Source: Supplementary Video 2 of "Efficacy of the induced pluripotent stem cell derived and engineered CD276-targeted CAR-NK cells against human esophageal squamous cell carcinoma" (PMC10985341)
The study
The authors put a chimeric antigen receptor (CAR) against the surface protein CD276 (B7-H3) into human induced pluripotent stem cells, differentiate these into natural killer (NK) cells, and test them on patient-derived organoids, primary cultured tumour cells, and the carcinoma line KYSE-150 in culture and in mouse xenografts.

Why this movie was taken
It belongs to the cell-line tests. KYSE-150, an adherent human line that expresses CD276, is co-cultured with the CAR-NK cells. The view is a single panel labelled 20X PH (phase contrast), with no fluorescent marker; no label separates the two cell types. No control without NK cells or with unmodified NK cells is shown in this file. The cell numbers, NK-to-target ratio, frame interval and total duration are not given for this movie, and no clock is printed. Scale bar 50 µm.

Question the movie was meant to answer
What happens to KYSE-150 cells over time when CD276-targeted CAR-NK cells are present, and how do the cells in the field behave?

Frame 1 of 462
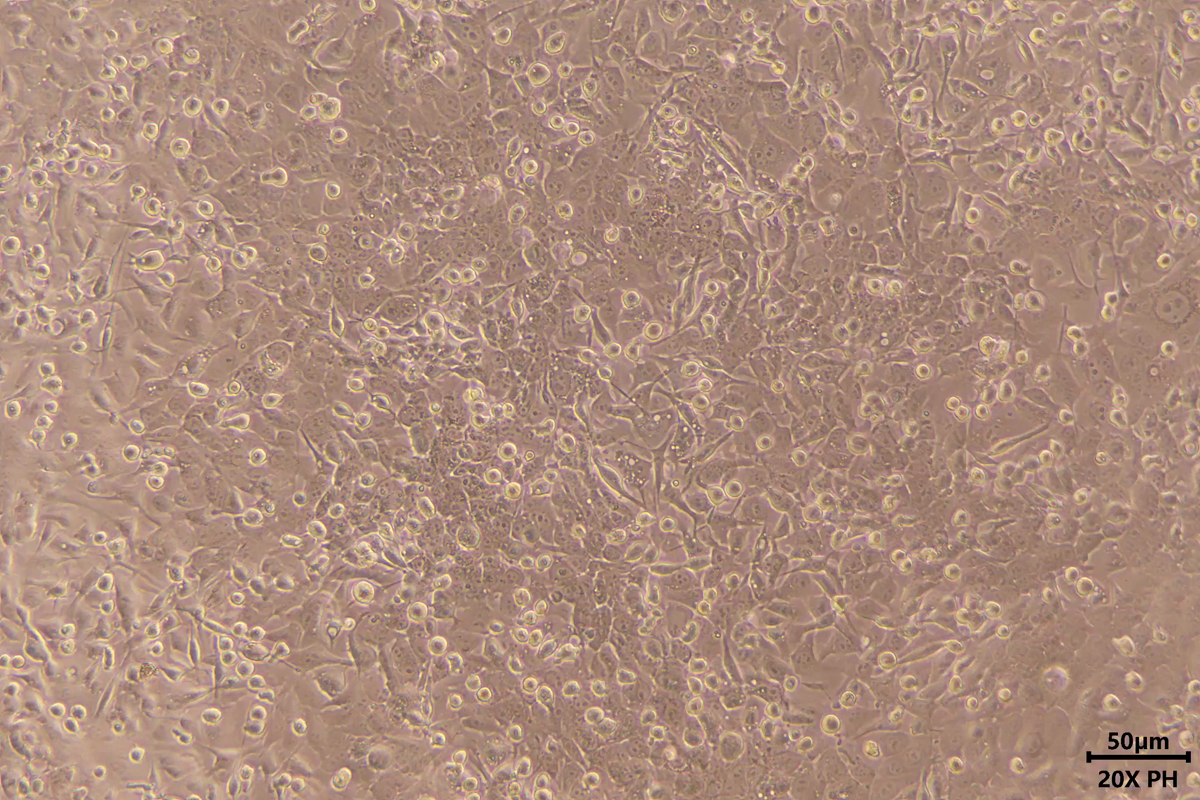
This co-culture brings a human oesophageal carcinoma line, KYSE-150, together with stem-cell-derived NK cells carrying a CAR against CD276. The tumour cells grow as an adherent sheet held to the dish and to one another, while NK cells are small, loosely attached and motile. In other NK systems, a killer cell that finds its ligand forms a synapse, moves its lytic granules to the contact and releases perforin and granzymes, so the target dies by caspase activation or membrane rupture. Here CD276 should trigger the CAR, though native activating receptors could also contribute, and without a control the movie cannot separate the two.

At the start the tumour layer is still largely continuous: flat polygonal and spindle-shaped cells spread edge to edge, many with visible nuclei and nucleoli. Over them lie many compact, phase-bright cells, roughly 8–12 µm across, singly, in pairs and in small clusters. Most are probably NK cells, and a few teardrop shapes suggest crawling, but mitotic or dying KYSE-150 cells also round up and look bright. Many already touch the sheet, though overlap alone does not prove a synapse. Granular patches hint at some damage or debris already present; how long the cells had been together is unknown.

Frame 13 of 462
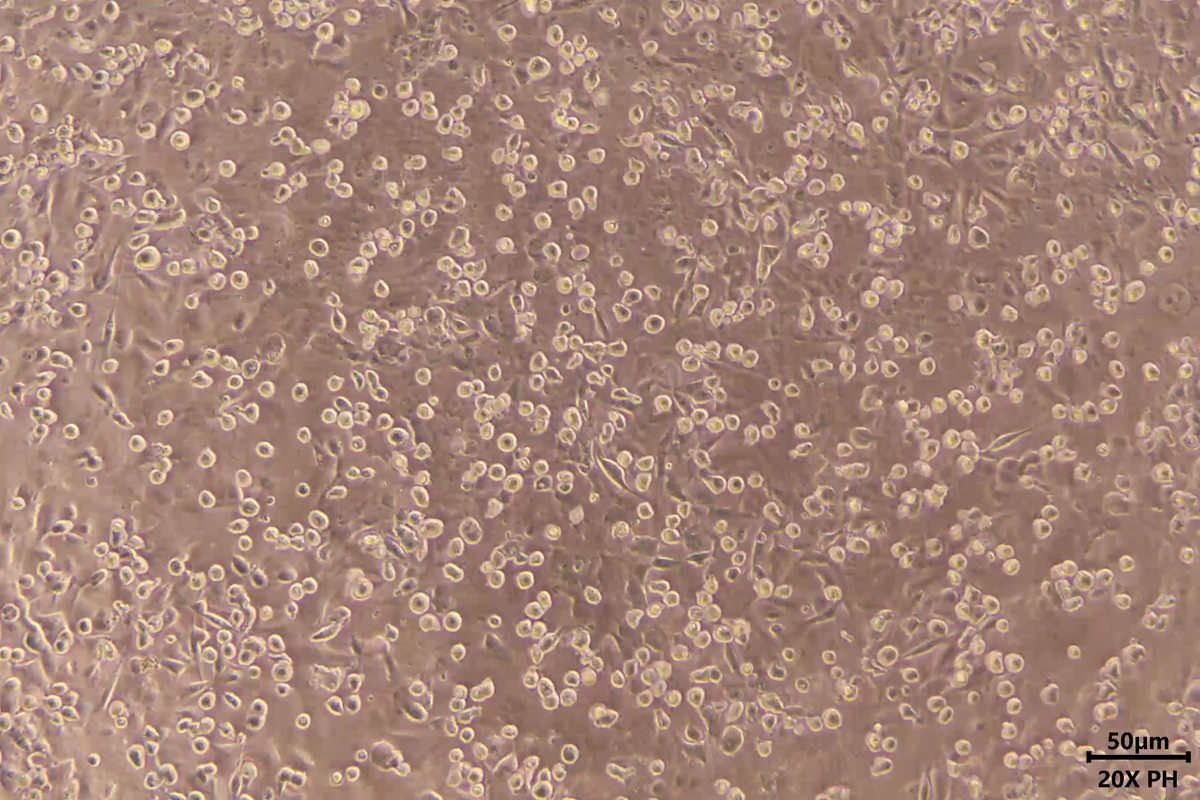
NK cells are most likely settling onto the tumour layer and gathering there, the encounter step that must come before contact killing. Compact bright cells of fairly uniform size, about 10–12 µm, increase steadily to perhaps twice their starting number. They appear across the sheet rather than spreading from one site, and more now sit in pairs, short chains and small clusters. Sedimentation from the medium, aided by crawling, fits this better than division. Some may be KYSE-150 cells that have rounded up, which phase contrast cannot exclude.

The tumour sheet's outlines fade at the same time, but this is not good evidence of mass death: the focus seems to have moved up towards the round cells, and several spindle cells and a large spread cell remain in place, only blurred. Contact opportunities have therefore risen, while CAR engagement, granule release and target lysis remain unshown. The fading also makes the debris noted earlier hard to follow.

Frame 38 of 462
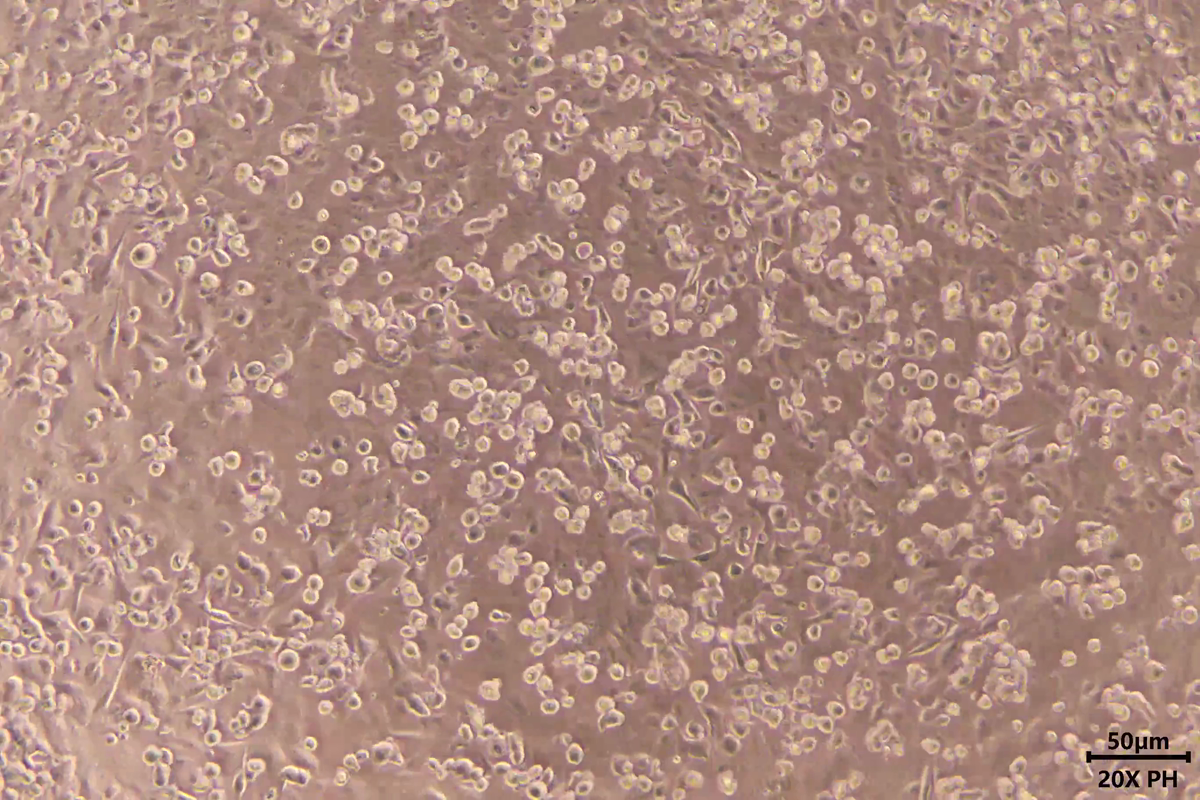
The bright round cells, most of them probably NK cells, finish arriving early in this interval and then turn to aggregating. Their number levels off, while singles, pairs and short chains in the middle of the field draw together stepwise into compact, partly stacked groups of roughly four to fifteen. Neighbours change partners from one moment to the next, and a row of cells near the centre soon breaks up, so this looks like active crawling and adhesion rather than division or further sedimentation. In activated T cells, LFA-1 binding ICAM-1 drives comparable clustering [PMC6143661]; NK cells may use the same pair.

The spaces opening between groups are free of round cells but not of tumour cells: faint flat outlines and nuclei still show there, out of focus. Some groups gather beside spindle-shaped KYSE-150 cells, as recruitment to targets would predict, but others lie apart from any visible target, so adhesion between NK cells could explain much of it. Below and right of centre, a widely spread KYSE-150 cell carries bright round cells next to its nucleus and keeps its margin extended, so contact alone has not yet harmed it. A few larger round cells barely move, perhaps rounded tumour cells. Clear lysis is still not visible.

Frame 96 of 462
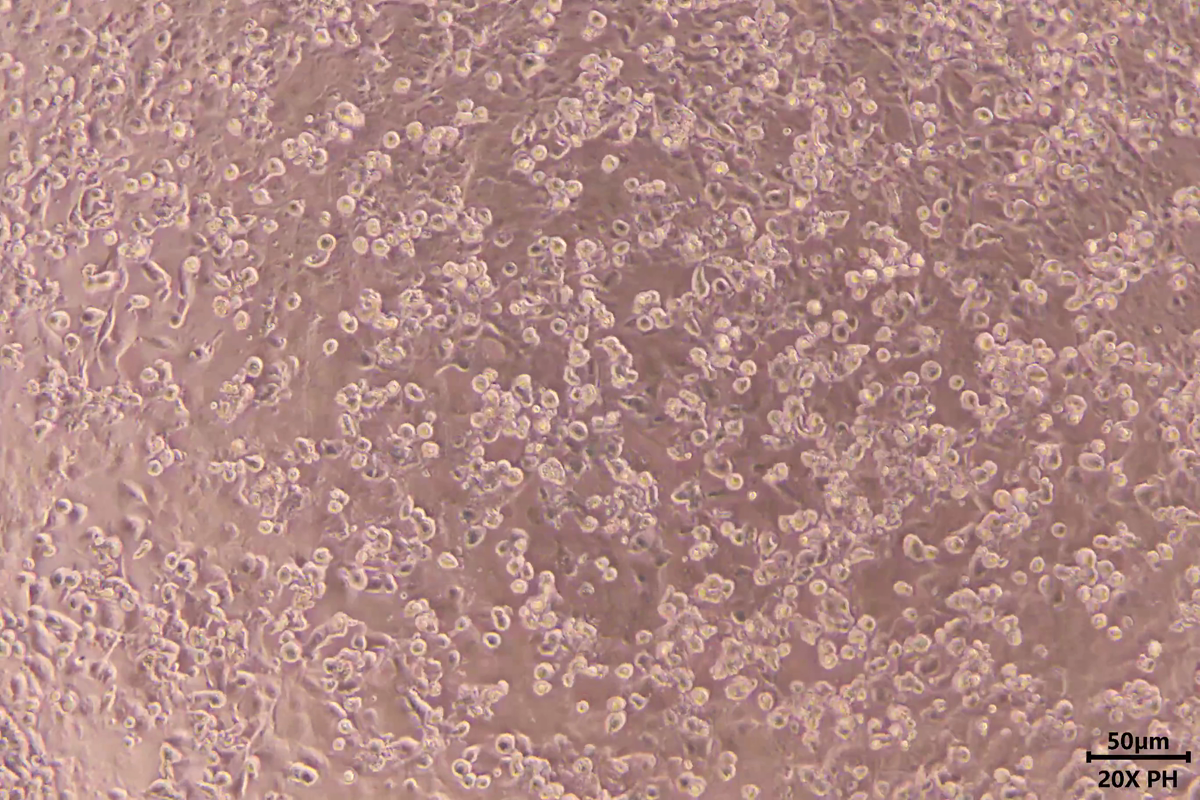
Contact now turns into tumour-cell collapse in at least two places below and right of centre. A flat KYSE-150 cell, about 25 µm across with its nucleus in view, has carried bright round cells, probably NK cells, since before this interval. Around frame 72 the body beside its nucleus rounds up, within about seven frames its spread margin is gone, and a knobbly, granular ball about 10 µm wide remains to the end. Beside it, a spindle-shaped KYSE-150 cell is met by compact cells at its flank; two sit there by frame 74, its outline frays from about 78, and by 90–96 it has crumpled into a short, lobed mass. Retraction followed by blebbing is what perforin and granzyme delivery would produce, and a dividing cell would not stay granular. The identity of the attackers and the part played by the CAR remain inferred.

Targets do not all yield at once: an angular tumour cell nearby keeps its corners although a round cell stays pressed against it, and an upright spindle cell persists, becoming more curved. Elsewhere, smooth clusters turn into ragged clumps of smaller bodies, gradually and mostly in the second half. Some of this is probably fragmentation, but tightly packed, ruffling NK cells would look similar. One compact group right of centre tightens, then loosens into a short row. Toward the left edge, elongated cells show thicker, brighter borders, suggesting retraction from the dish.

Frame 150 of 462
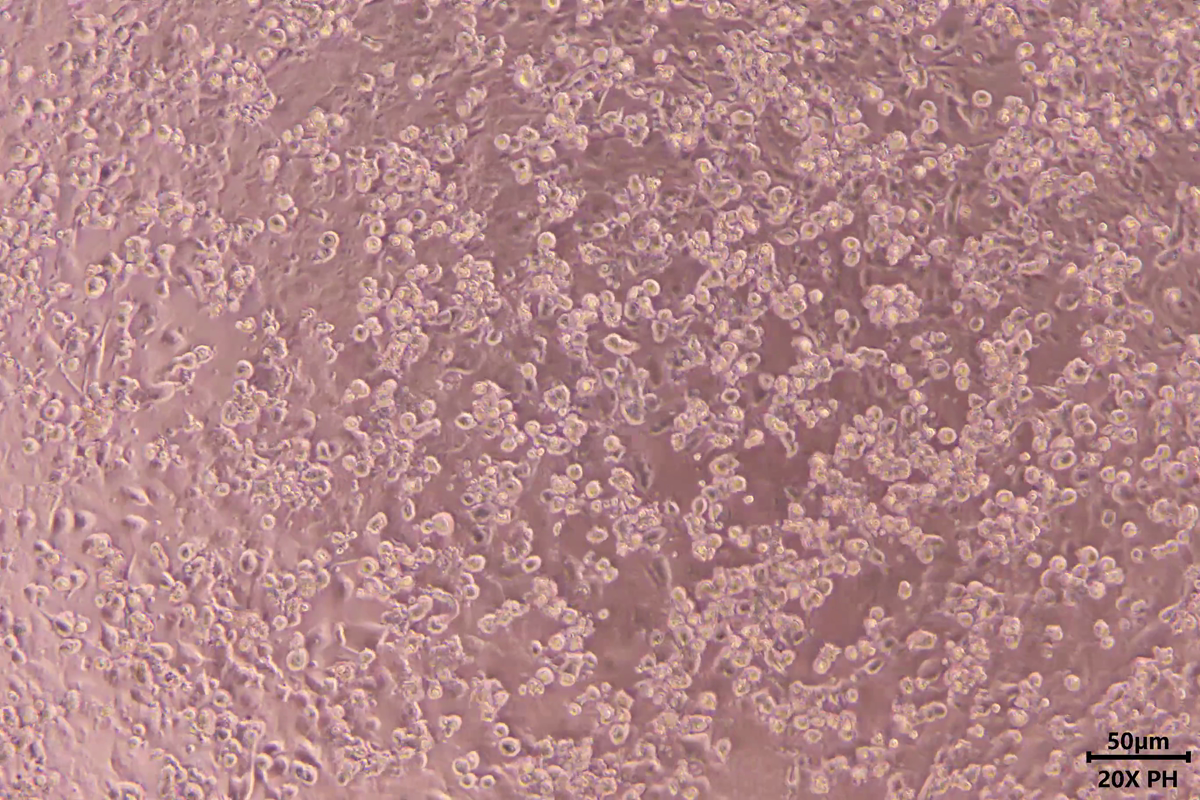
The round cells, most of them probably NK cells, keep merging into larger aggregates. Right of centre, scattered clumps join by stages into a broad, branching band of several dozen cells, while small smooth patches open beside it. Above this band, a loose group tightens into a compact rosette late in the interval. Its members change along the way, so crawling and mutual adhesion explain this better than division. Many cells in the band are smooth and round, so some of the ragged texture seen before was probably packed, ruffling live cells.

The two collapsed tumour cells do not recover. The flat cell's remnant stays a granular ball, as a dead cell would, and the crumpled spindle soon gives way to separate oval and granular bodies. The angular KYSE-150 cell near them shows a slower response: it stays polygonal with a round cell fixed to its corner until about frame 132, then rounds up without breaking apart. Weakened adhesion after sublethal attack would fit, though rounding alone does not prove damage.

Granular clumps become conspicuous farther left. Toward the left edge, several of the thick-bordered elongated cells are no longer recognisable, although others remain as stiff, upright rods, and a patch there looks emptier. Detachment is plausible, but cover by NK cells could hide some. Killing of individual cells is therefore well supported; its dependence on the CAR is not tested.

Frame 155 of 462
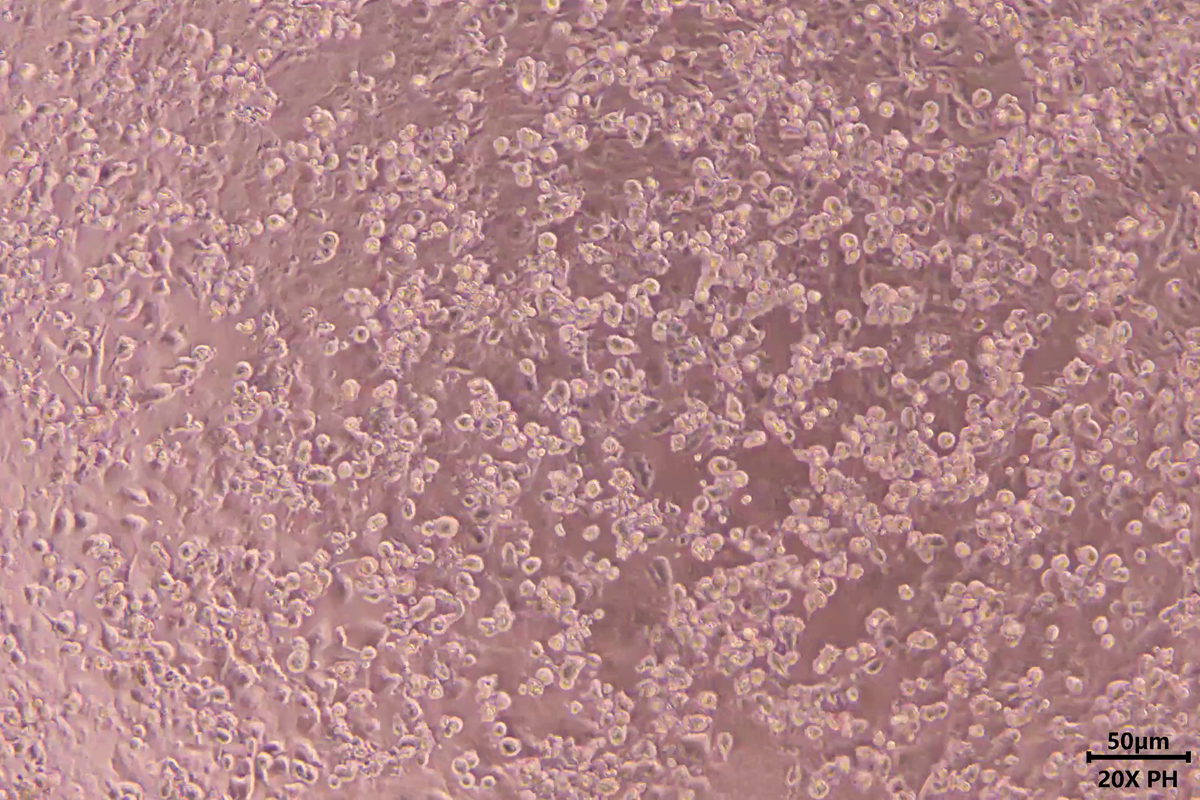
The co-culture changes little over these few frames: the pattern of aggregates and smooth patches holds, while individual round cells, most of them probably NK cells, shift by part of their width. The rosette right of centre stays in place and begins to rearrange within, its members moving against one another as living, loosely adherent cells would. The apparent fading of the borders between them says nothing about swelling or tighter packing, because image detail is lost across the whole field at the same time.

The slender, probably tumour, cells near the left edge keep their places, and so do an elongated tumour cell below centre and a granular body near it. No cell visibly rounds up, bursts or detaches. The interval is simply shorter than the several frames that the earlier tumour-cell collapses took.

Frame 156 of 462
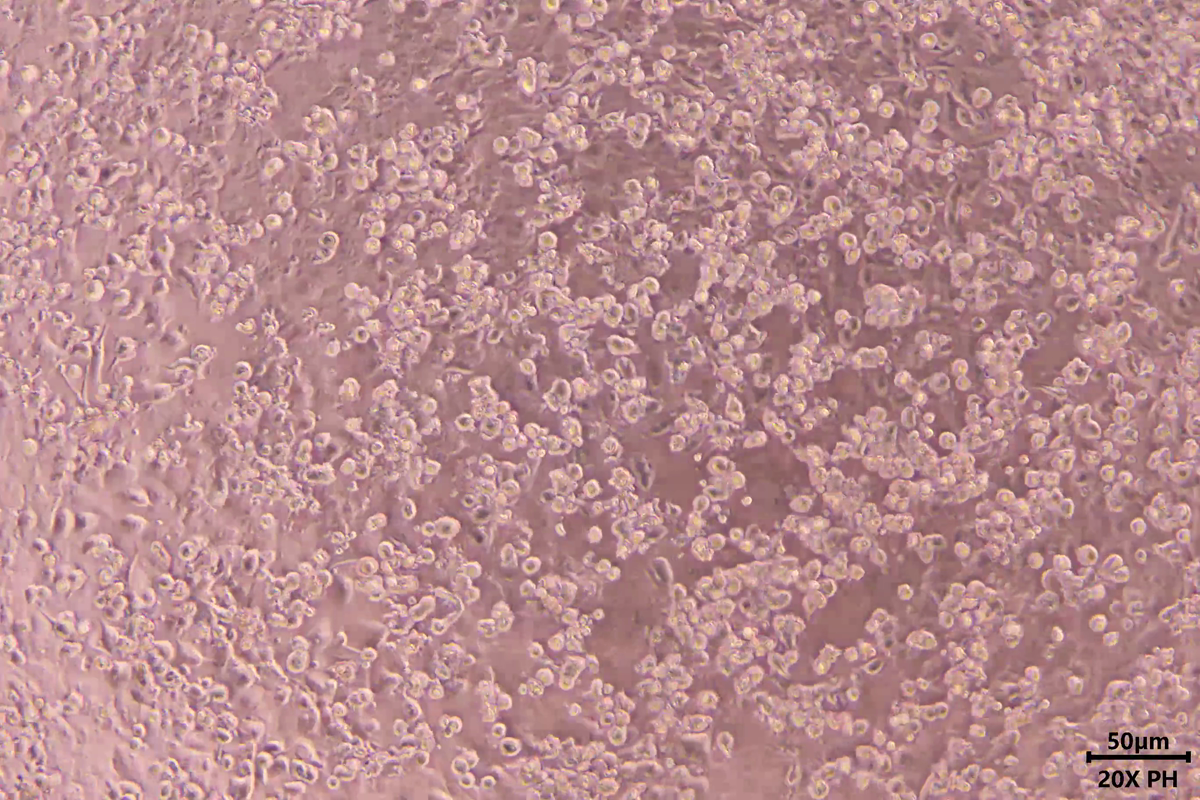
The co-culture holds its arrangement across this single frame step: the aggregates, the smooth patches and the slender, probably tumour, cells near the left edge all stay in place. Most round cells, probably NK cells, keep the same neighbours and shift by only a fraction of their own width, so partner exchange is slow compared with one frame.

The rosette right of centre keeps its position and footprint. Its left part looks smoother and more dome-like, but other moving clusters lose detail in the same way, so neither closer packing nor a swelling target should be read from it. No cell visibly bursts, detaches or divides, and this step adds no evidence for or against CAR-triggered killing of KYSE-150 cells.

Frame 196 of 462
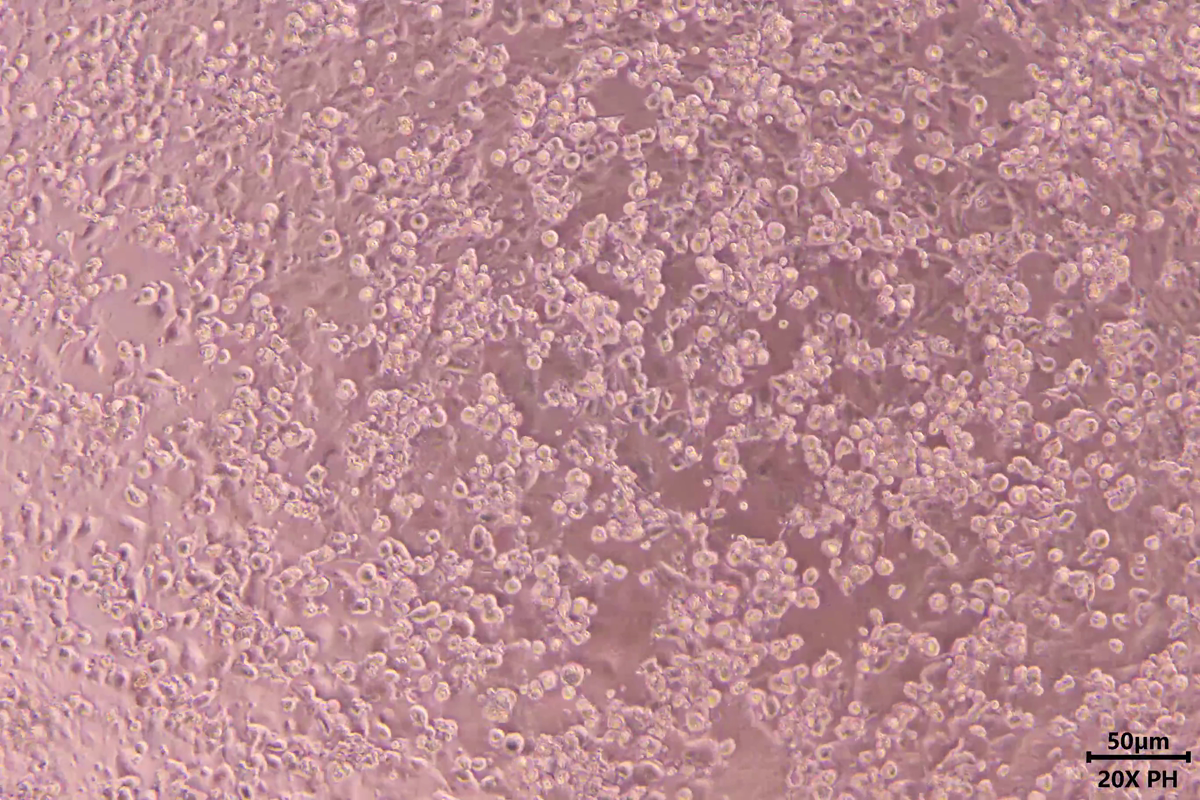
The co-culture keeps remodelling, and the rosette right of centre shows that its tight packing was temporary. Early on it loosens into separate round and oval cells, then briefly gathers again as a lobed mass and ends as a smaller group. Living, probably NK, cells that detach and re-adhere fit this best. Elsewhere, clusters form longer branching chains, and smooth patches between them persist or widen.

Tumour cells are lost one by one at the same time. An upright, elongated KYSE-150 cell beside a smooth patch below centre, with a compact cell fixed to its tail, shortens from about frame 162, becomes lumpy by 174 and is a pale, broken remnant by 180. This is collapse in place rather than cover by crawling cells, and it happens while a probable NK cell stays in contact, as with the two cells that collapsed earlier. Near the left edge, the upright rods shorten, turn ragged and are no longer recognisable by the end, and a smooth, sparsely occupied patch has opened there.

Repeated retraction beside attached compact cells makes NK attack the most likely cause. The movie still cannot say whether CD276 recognition, or a native activating receptor, triggered it.

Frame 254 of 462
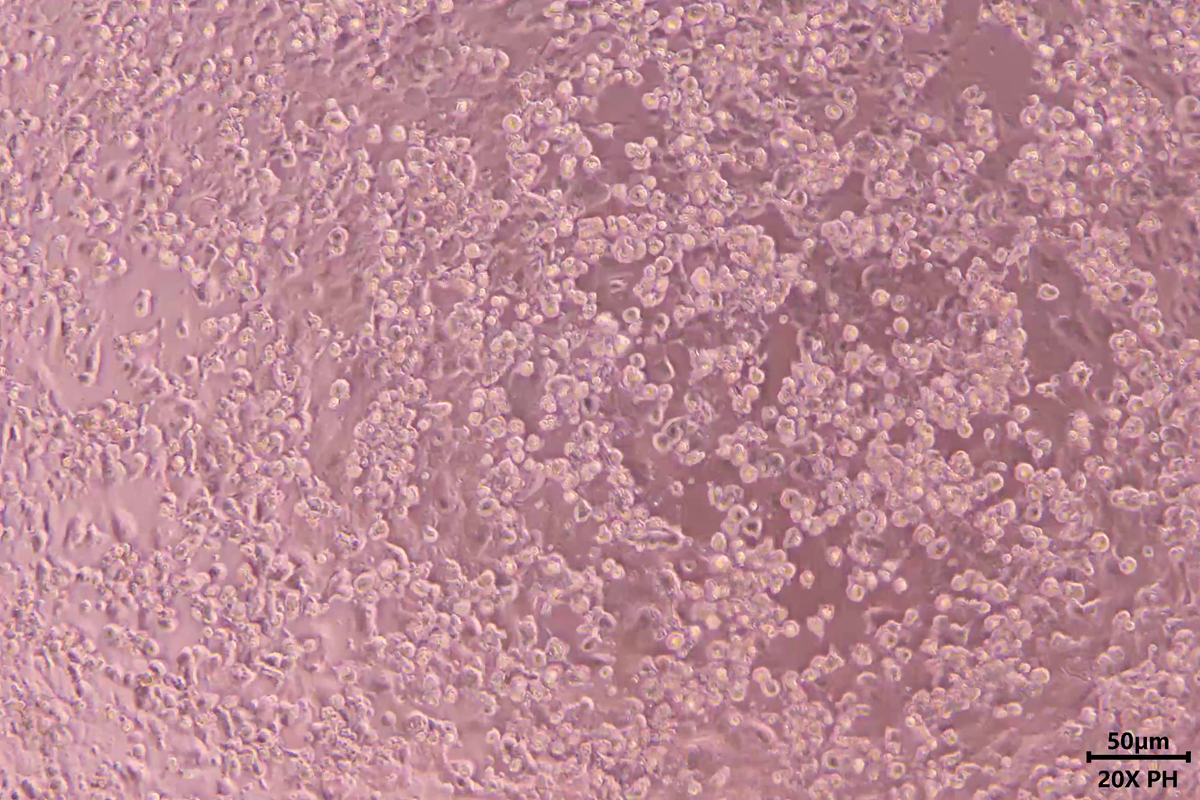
The round cells, most of them probably NK cells, are coarsening into fewer, larger aggregates. Right of centre, a small group in the middle of a clearing thins out stepwise to a few isolated round cells while clusters around it thicken, and by the end a broad clearing is ringed by dense, partly granular masses. Crawling and adhesion still explain this best, since cells move from gap to cluster without visible division.

Clearings there, near the upper right and toward the left edge widen gradually, but most are not yet free of tumour cells. Those on the right still show faint flat shadows and thin processes, probably spread KYSE-150 cells that stay attached after the round cells leave, although some slender cells in the central clearing fade by the end. At the left edge the ground is smoother, yet elongated cells stand beside the clearing, so the loss of targets there is partial.

NK crawling therefore accounts for much of this opening, and loss of the adherent layer lags behind it. No individual contact-to-collapse sequence stands out in this interval.

